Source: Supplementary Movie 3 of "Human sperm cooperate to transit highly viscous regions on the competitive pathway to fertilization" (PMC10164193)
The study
The authors bring human semen into contact with a more viscous medium in a microfluidic channel, mimicking viscosity contrasts in the female reproductive tract. They film how sperm swim, singly and in groups, and test what viscosity and the state of the sperm do to this.

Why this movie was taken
It is one of several examples of sperm groups of different sizes and arrangements, here listed by the authors as three sperm in a 65 cP medium (about 7% polyvinylpyrrolidone in PureSperm). The channel is filled with medium, raw semen is loaded at the inlet, and the setup is kept at 37 °C for 20 min before imaging with a 20× objective. The image is a single grayscale transmitted-light view with no fluorescent marker. The label "Sperm group" in the first frame marks the group. Whether the sample is frozen donor or fresh patient semen is not stated. The large dark blurred object and small dark specks are not identified. No clock or scale bar is visible in the frames supplied, and the frame interval is not given.

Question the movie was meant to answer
How are the sperm in the labelled group arranged, and how do their heads and flagella behave over time in this medium?

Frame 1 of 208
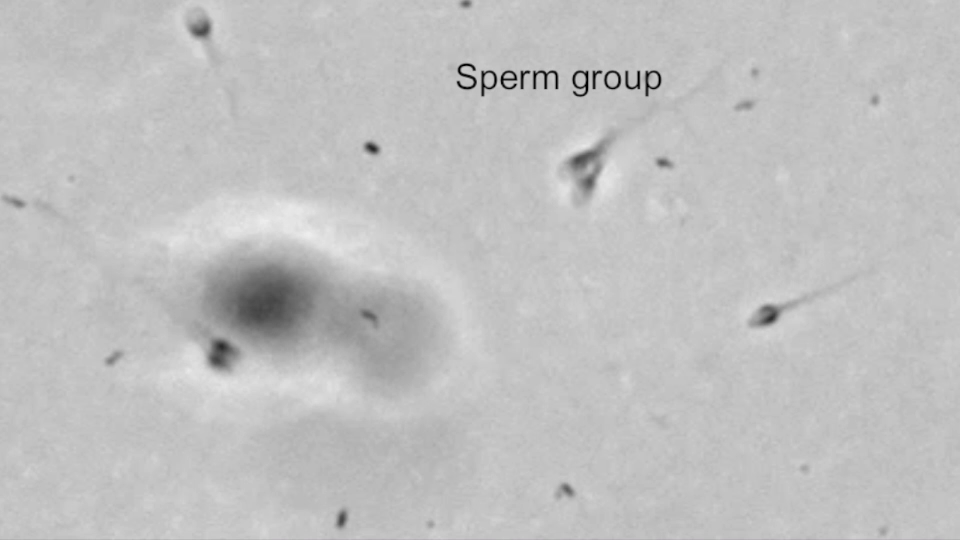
Human sperm from raw semen have entered a medium of about 65 cP, where each cell has to push itself along with its flagellum. Dynein motors, fuelled by ATP, slide the axonemal microtubules against each other, and the resulting bending waves drive the cell head first. At this scale viscous drag outweighs inertia, so a cell stops almost as soon as its flagellum does. In other work, thick media flatten the beat and concentrate bending toward the tail's far end, and flagella lying close together can synchronise through the fluid. The movie tests whether grouped sperm hold together and coordinate in such a medium.

In the labelled group, the heads are packed into a wedge, and their tails converge just behind into what looks like one thin, shared bundle. The heads overlap too much to confirm the authors' count of three, and one frame cannot separate adhesion from hydrodynamic pairing or a chance crossing. The tails look nearly straight, but beating and swimming cannot be judged yet. A nearby single sperm has its head and tail aligned much like the group's, giving a useful comparison, while another single sperm points a different way, so the cells do not all share one heading.

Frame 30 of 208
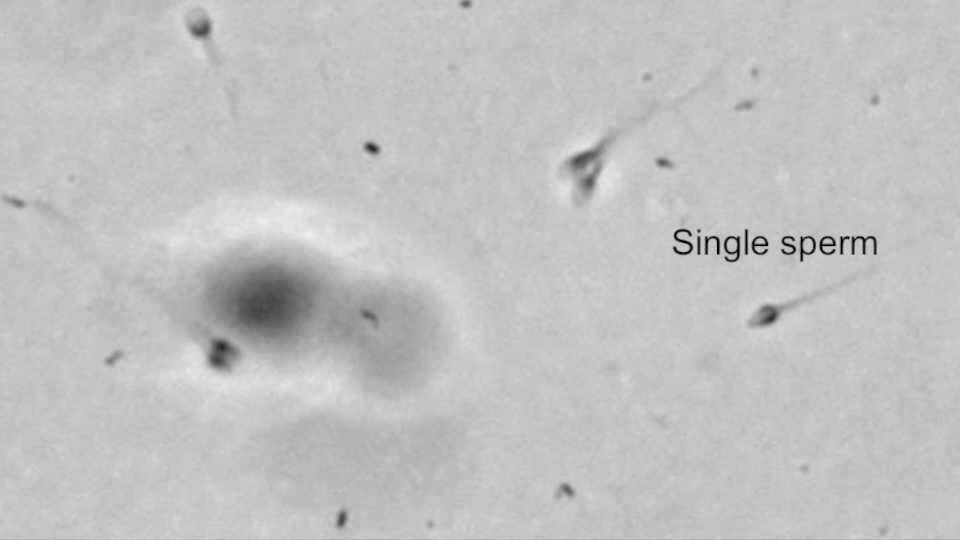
The sperm show no measurable change over this interval. The group's wedge of heads, its trailing flagella and the neighbouring single cells all keep the same positions and shapes. Identical flagellar outlines in every cell, along with unchanged background grain, suggest that the opening image is being held still while labels are shown. This stillness therefore shows neither immotile sperm nor a stable group.

The authors now label the nearby lone cell "Single sperm", confirming it as the comparison for how one flagellum drives one head in the same medium. The group's shared tail bundle has a shallow bend partway along, so my earlier "nearly straight" was too strong. A very faint strand may also diverge there, perhaps one flagellum's distal end leaving the bundle. The bend could be a flattened, low-amplitude wave of the kind expected in a thick medium, but only moving frames can show whether it travels toward the tip.

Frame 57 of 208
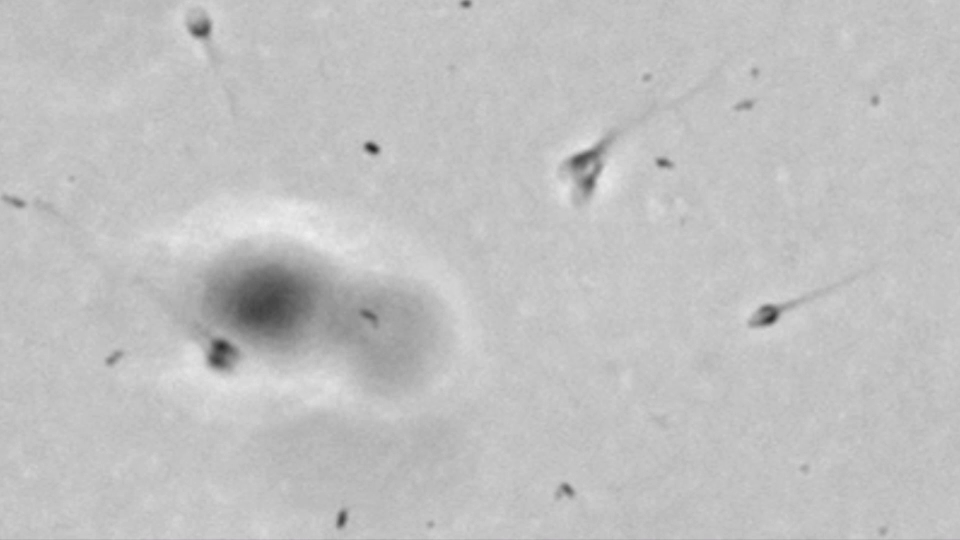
The sperm still show no swimming or beating that can be measured. The group keeps its wedge of heads and gently bent tail bundle, and the labelled single sperm keeps the same head position and straight flagellum after its label disappears. The other cells are equally unchanged.

A beating human flagellum changes shape within a fraction of a second, even when a thick medium slows it and flattens its wave. Several independent cells would be very unlikely to return to the same outline at every sampled moment. The opening image is therefore probably still being held, although without a clock, cells that are truly immotile cannot be excluded. The motionless specks do not settle this, because 65 cP strongly damps Brownian drift and some specks may be stuck to the channel surface.

The group's cohesion, and whether its shallow bend is a travelling wave, remain untested.

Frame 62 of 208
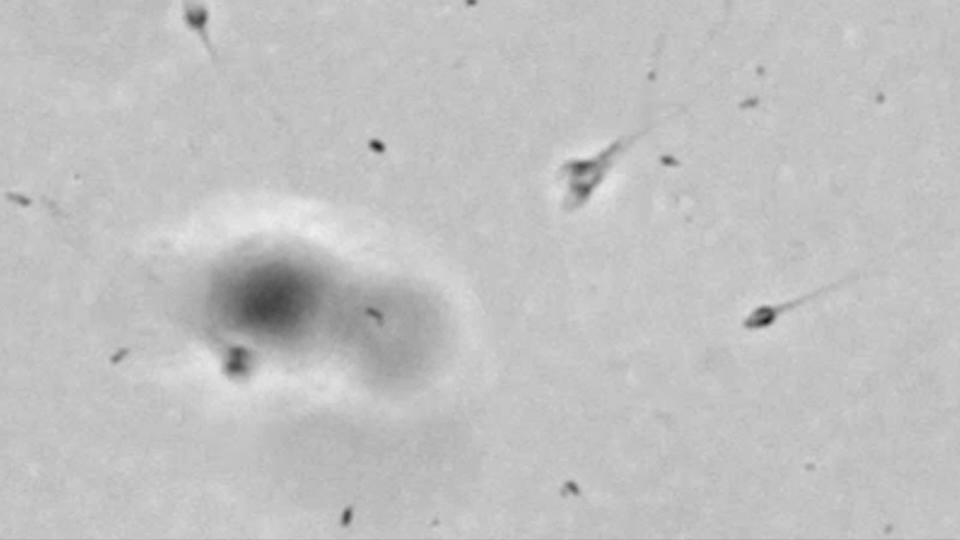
The sperm are now swimming: every clear cell advances head first and every traceable flagellum changes shape, so the opening image was indeed a hold and these cells are motile at 65 cP. The specks and the large blurred object all shift together by a small, equal amount, suggesting stage or bulk-fluid movement. Sperm move differently from them and along their own headings, so this is self-propulsion.

The group advances as a unit, its wedge of heads still packed and its tails still gathered just behind. Farther back, the flagella now splay into faint separate strands. The heads therefore stay together without the whole tails being locked in one shared bend. Adhesion at the heads or close hydrodynamic coupling could explain this, and so few frames cannot separate them. The earlier shallow bend was probably part of a beat, but its travel toward the tip is not resolved.

The labelled single sperm swims on a similar heading, its distal tail bending and straightening.

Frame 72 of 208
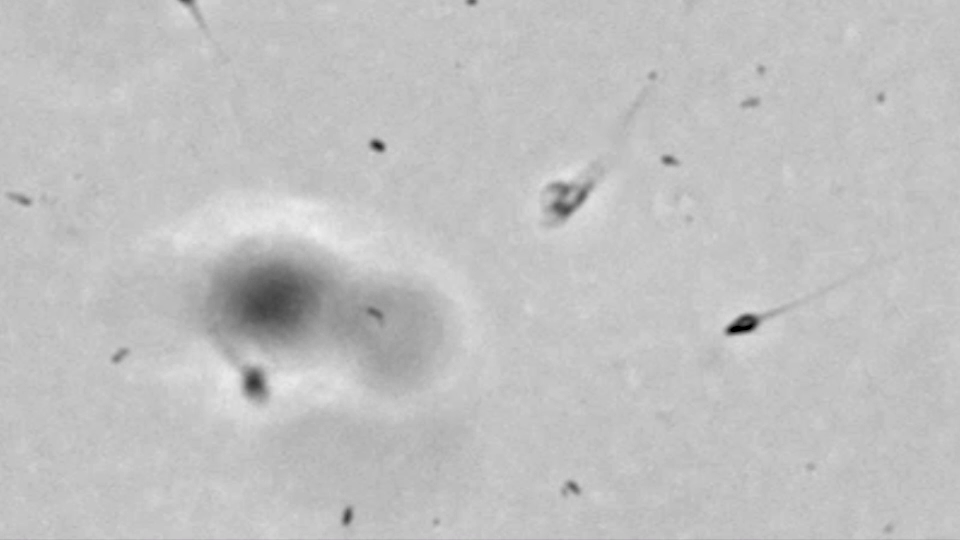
The group now swims as a single motile unit, covering clearly more ground than the labelled single sperm while the specks stay fixed, so its advance is self-propelled. Its visible tails swing from one side of the path to the other and back, and the head wedge rocks with them, its outline narrowing and broadening. Such rocking is expected at low inertia, where each sideways tail stroke must be balanced by the heads. The heads turning together suggests mechanical contact or very close hydrodynamic coupling.

The splayed strands seen earlier give way to one traceable distal strand, so the splay was transient. This fits partly synchronised beating, but faint flagella may be out of focus, and repeated frames prevent counting the beat.

The single sperm bends mainly its distal tail and its head yaws little. The sperm on the other heading swims out across the field edge head first, leaving its tail trailing behind it. A blurred body beside the large object shows a tail: it is another sperm, swimming on yet another heading, which argues against flow carrying all the cells.

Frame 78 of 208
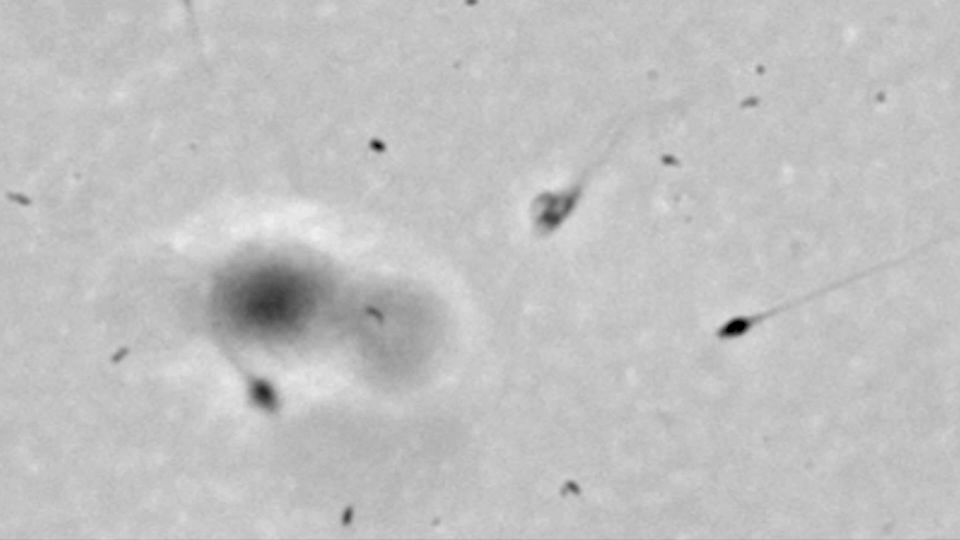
The group keeps swimming as a unit, and its flagella are now partway through a bend. The distal tail, nearly straight before, curves off to one side while the part behind the heads stays fairly straight. This supports bending concentrated toward the tip, as reported for thick media, though there are too few distinct images to follow a wave along the tail. Only one distal path can be traced, so synchrony among the flagella remains unproven.

The wedge of heads becomes more compact without any head leaving it, probably through rocking or rolling that changes how the heads overlap.

The group advances about twice as far as the labelled single sperm, but the blurred sperm beside the large object covers nearly the same ground as the group. Grouping therefore cannot be credited with faster swimming here, especially as so short a step includes head rocking. The single sperm's flagellum straightens, and its head loses its bright centre, which could mean rolling or a slight focus change.

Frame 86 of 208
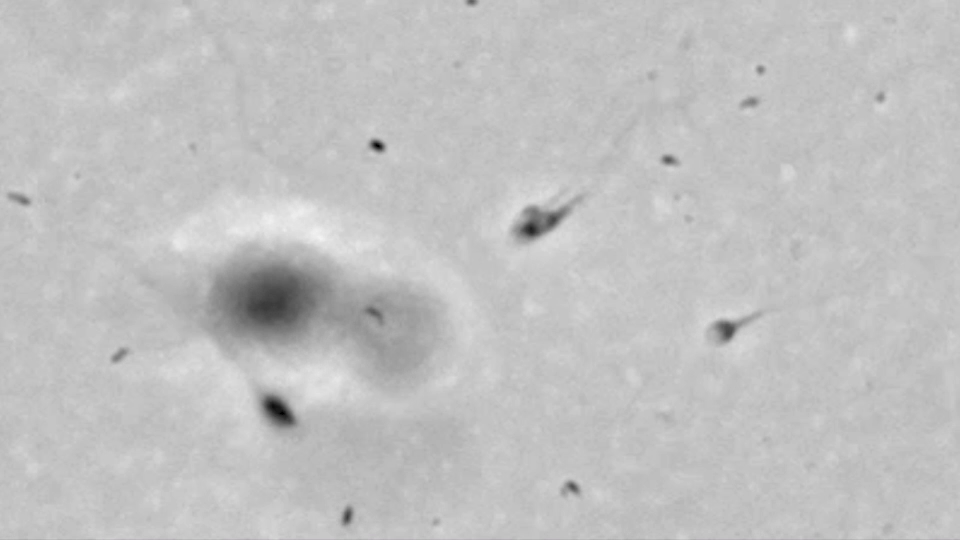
The group keeps swimming as one unit, and its tails now show more clearly that it contains separate flagella. Two stems leave the head wedge at slightly different points and run almost parallel before fading, which establishes at least two sperm; the authors' third remains hidden by overlap. The distal tail first curves to one side, then the wedge swings and lengthens along its heading, as expected when heads counter-rotate against tail strokes. The heads staying packed while the stems separate suggests that the coupling is strongest at the heads, probably by contact, though adhesion is not shown.

The single sperm's dark, narrow head becomes paler and rounder, consistent with its flattened head turning from edge-on to face-on. This favours rolling over the focus change I considered earlier, although its fading distal tail suggests that this part has left the focal plane. The group again advances farther than this cell, but the sperm beside the large object nearly keeps pace, so grouping still cannot be credited with extra speed.

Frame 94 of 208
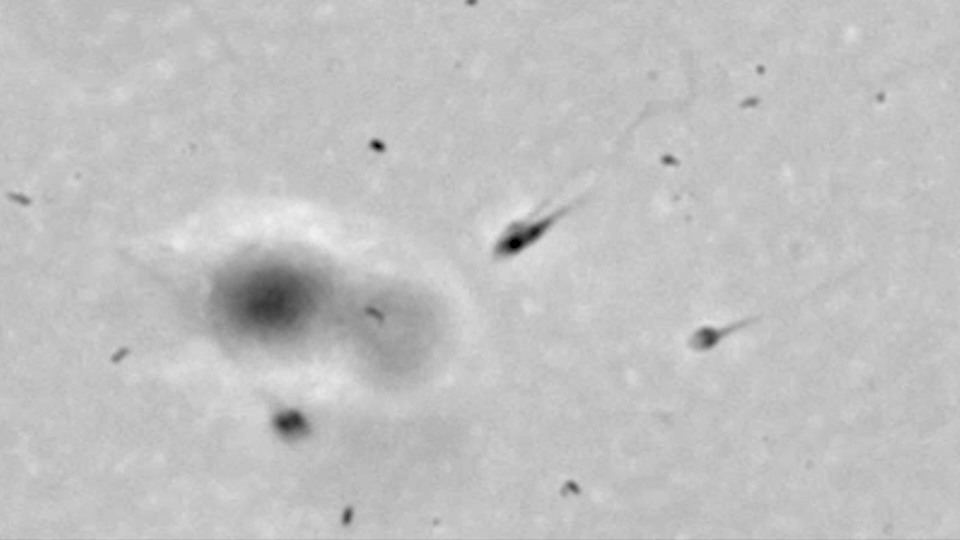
The group keeps swimming as one unit, and its bending is again strongest far from the heads. The stems behind the wedge stay fairly straight, while the distal flagellum first fades, reappears nearly straight, then curves into a tight double bend near its end. This strengthens the case for distal bending in this thick medium, although one strand cannot show whether the flagella beat together. Two stems still run side by side, separated by a narrow gap, so the tails are not fused along their length.

The broad wedge becomes narrow and dark without losing a head, probably because flattened heads turn more edge-on as the group rocks or rolls. The sperm beside the large object does the reverse, its dark spindle-shaped head becoming rounder and paler, and the single sperm's head darkens slightly. Such differing changes fit each cell or group rolling on its own better than one shared focus shift.

The group's lead is now modest, reinforcing caution about any speed benefit.

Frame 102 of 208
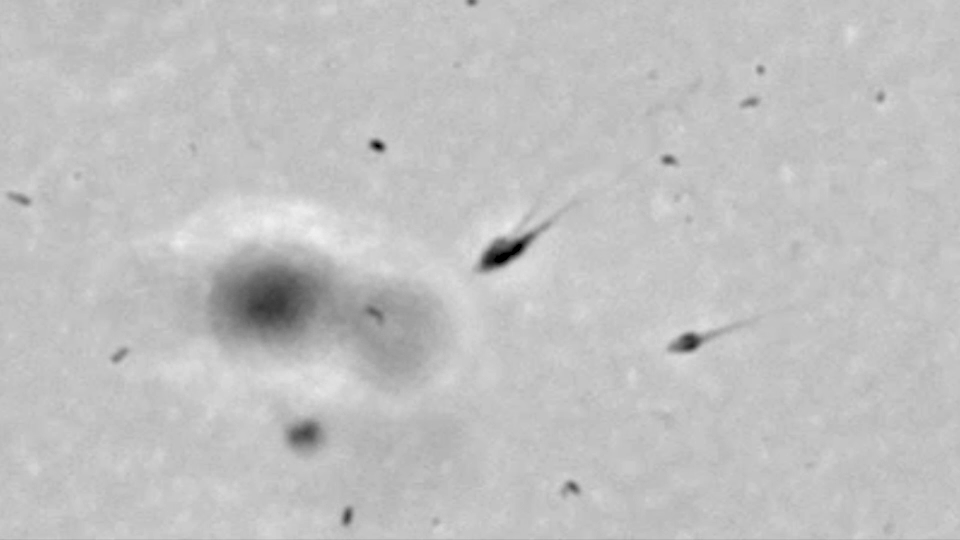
The group completes a rocking swing while staying joined. The heads turn to one side and swing back onto roughly their earlier heading, and the unit keeps gaining ground throughout, with the largest step as the swing ends. Such rocking is expected at low inertia, because each sideways tail stroke is answered immediately by the heads.

Mid-swing, a paler, rounded head appears beside the dark leading one, with a fainter stem that seems to arise from it, diverging from the main stem. This strengthens the case for at least two overlapping sperm, staggered and rotating together; a third is still not resolved. The outline then becomes darker along its length, which fits rolling or rocking rather than separation. The distal flagellum fades and briefly returns as a curve, leaving tail synchrony unresolved.

The single sperm's rounded head becomes a dark spindle, supporting rolling edge-on. It covers nearly the same distance as the group, so the group's earlier lead does not persist.

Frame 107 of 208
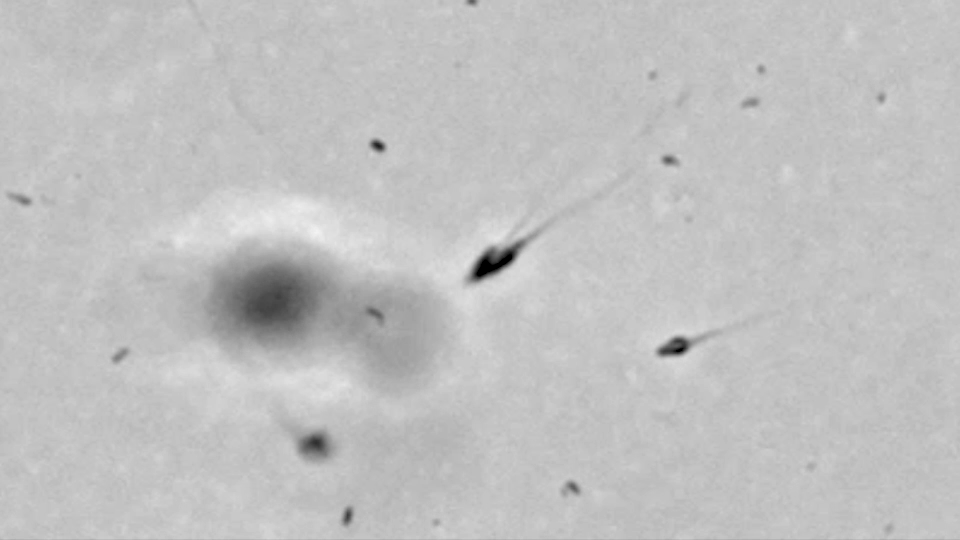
The group keeps swimming as one unit, and its flagella show their separate shapes more clearly while the heads stay together. Two stems still leave the rear of the wedge, and a pale notch now lies between their bases. This suits two overlapping heads side by side, but a third sperm remains unresolved. A long distal strand first runs nearly straight, at a steeper angle than the main stem. It is then traceable as a main stem that curves gently and turns sharply farther back, again placing the strongest bending away from the heads. The second stem fades too early to tell whether the tails beat in step.

The single sperm advances somewhat less than the group, while the blurred sperm roughly matches it, its trailing tail again visible, so a group speed benefit is still not supported.

A long, thin curved filament also crosses the field edge ahead of the group. It lies where the sperm that left the field earlier swam out and points back along that cell's path, so it is most likely that cell's flagellum still trailing behind the unseen head.

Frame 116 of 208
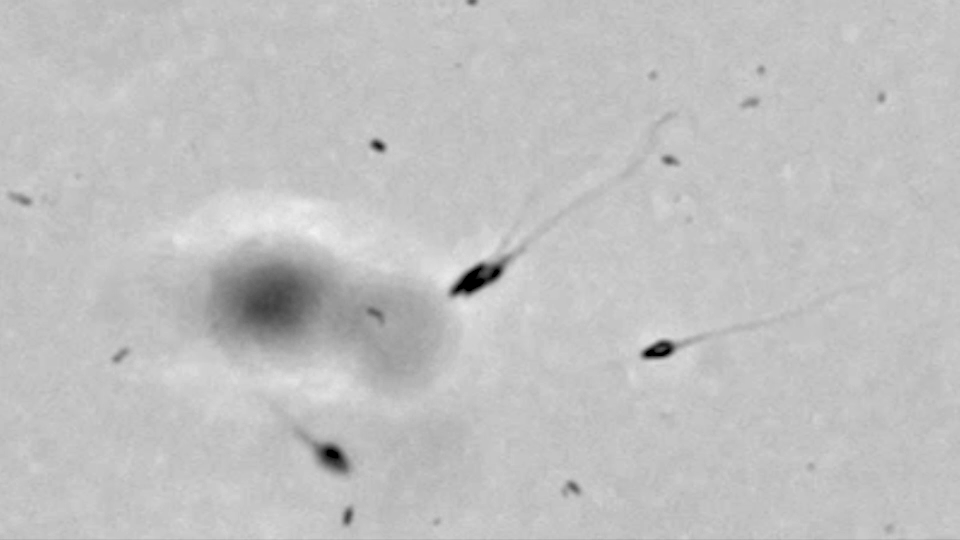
The group keeps swimming as one joined unit while its heads roll or rock together. The wedge briefly shows two pale centres with dark rims, lying side by side and slightly staggered, then becomes a narrower spindle. This is the clearest view yet of two flattened heads pressed together; a third is still not resolved.

The two stems stay well apart just behind the heads, the fainter one steeper. The flagella are therefore separate there, supporting coupling mainly at the heads. The traceable flagellum stays almost straight along its front half, then steepens and hooks at its tip, again placing bending distally. The fainter stem fades too soon to test synchrony.

The single sperm now shows a long, shallowly curved flagellum, so its earlier short tail was probably partly out of focus. The sperm beside the large object sharpens into a dark spindle, suggesting it is nearing the focal plane, probably while rolling, and it advances about as far as the group.

The trailing tail of the sperm that left the field shortens and then vanishes, as expected while that cell draws it out of view, although loss of focus could add to the fading.

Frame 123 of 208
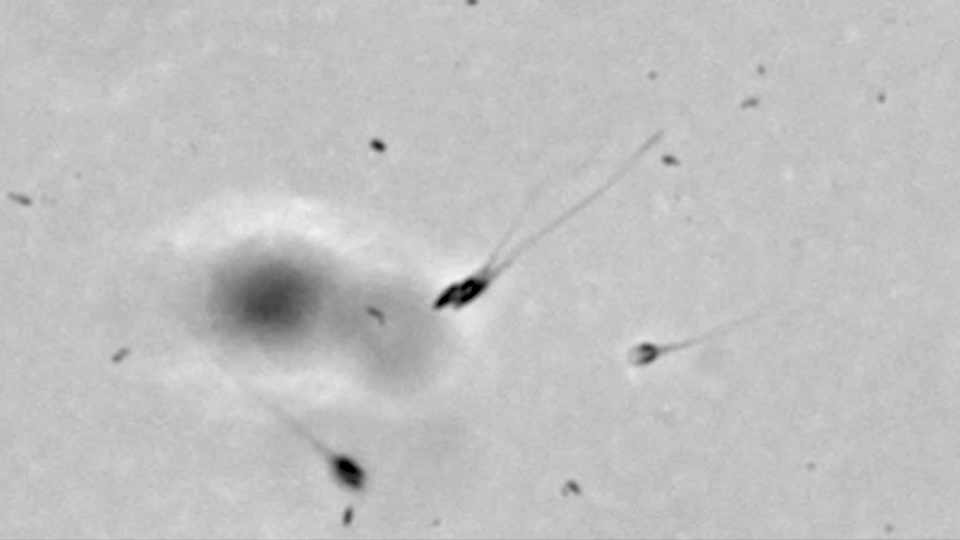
The group keeps swimming as one unit, and its flagella show most clearly yet that they bend separately while the heads stay together. The tail bases draw closer, then spread again. The fainter flagellum leaves steeply and appears to bend onto a course nearly parallel to the main one, while the main flagellum loses its distal hook and becomes almost straight. Two different shapes at one moment argue against a fully shared bend, but the faint strand's end is lost, so partial synchrony remains possible.

The heads darken into a narrow spindle, then reappear staggered, one partly ahead of the other, with pale centres. Rolling together would explain this while keeping them in contact; the third sperm is still not distinct.

The single sperm's head again becomes pale and rounded as its distal tail fades, fitting repeated rolling. It advances less than the group, but the sperm beside the large object at least matches the group, its tail and head sharpening as it nears focus. A group speed advantage remains unproven.

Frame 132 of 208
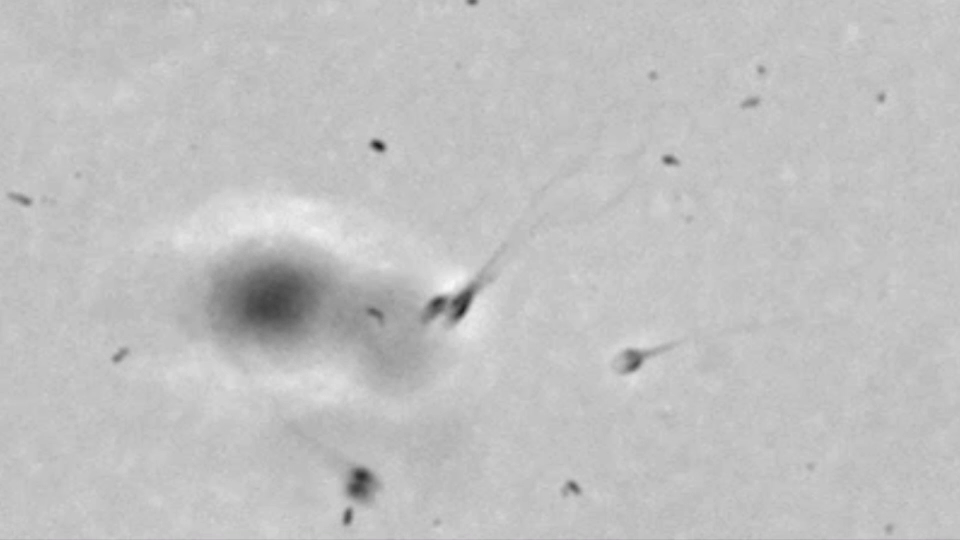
The two visible sperm in the group keep swimming together while their heads roll or pivot, and for the first time both flagella can be followed well behind the heads. The joined spindle opens into two elongated, staggered heads with a pale gap between their fronts, still touching or overlapping toward the rear. Neither head leaves, so this looks like a change in shared orientation, though slight splaying about a contact point is possible. A third head is still not distinct.

The main flagellum, straight before, develops a curve and approaches its neighbour near the heads. Farther back, one flagellum starts steep and flattens, while the other starts shallower and steepens. These opposite bends strengthen the case for mechanically joined cells whose beats are not fully in step; faint tips and possible crossings still limit this reading.

The group, single sperm and sperm beside the large object advance almost equally, giving no sign of a speed benefit. The last cell's head becomes lobed and blurred as its tail fades, so its approach to the focal plane was temporary, probably because it rolls or changes depth.

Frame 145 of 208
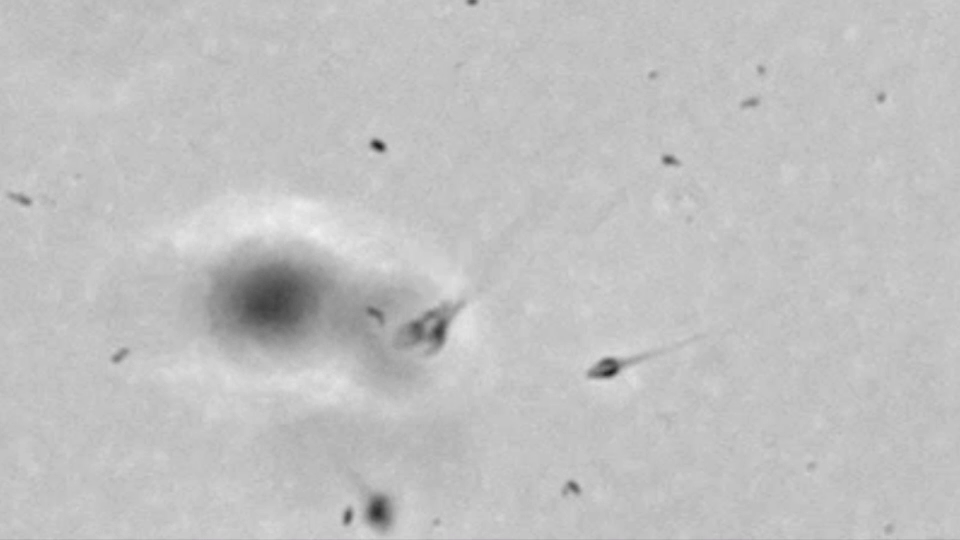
The group keeps swimming as a joined unit, and its two visible sperm now hold a side-by-side arrangement for most of the interval. Their heads stay separated by a pale gap at the front but converge toward the rear. This persistence supports contact near the head bases or necks, though adhesion is still not shown. The heads then become paler, broader and overlapping, as expected if their flat faces roll into view. Extra internal edges could hint at the third sperm, but overlap of two heads could also produce them.

The flagella first diverge as a steep and a shallower strand, then line up as one main stem near the heads. That stem later swings to a shallower course with a gentle curve before two faint strands reappear. Beating could bring the tails together, but if the joined heads are rolling, one tail would also pass in front of the other in this view without the two touching. Synchrony is still unresolved.

The single sperm's pale head narrows into a dark spindle, again fitting rolling. The group advances farther than this cell, but the sperm beside the large object nearly matches it.

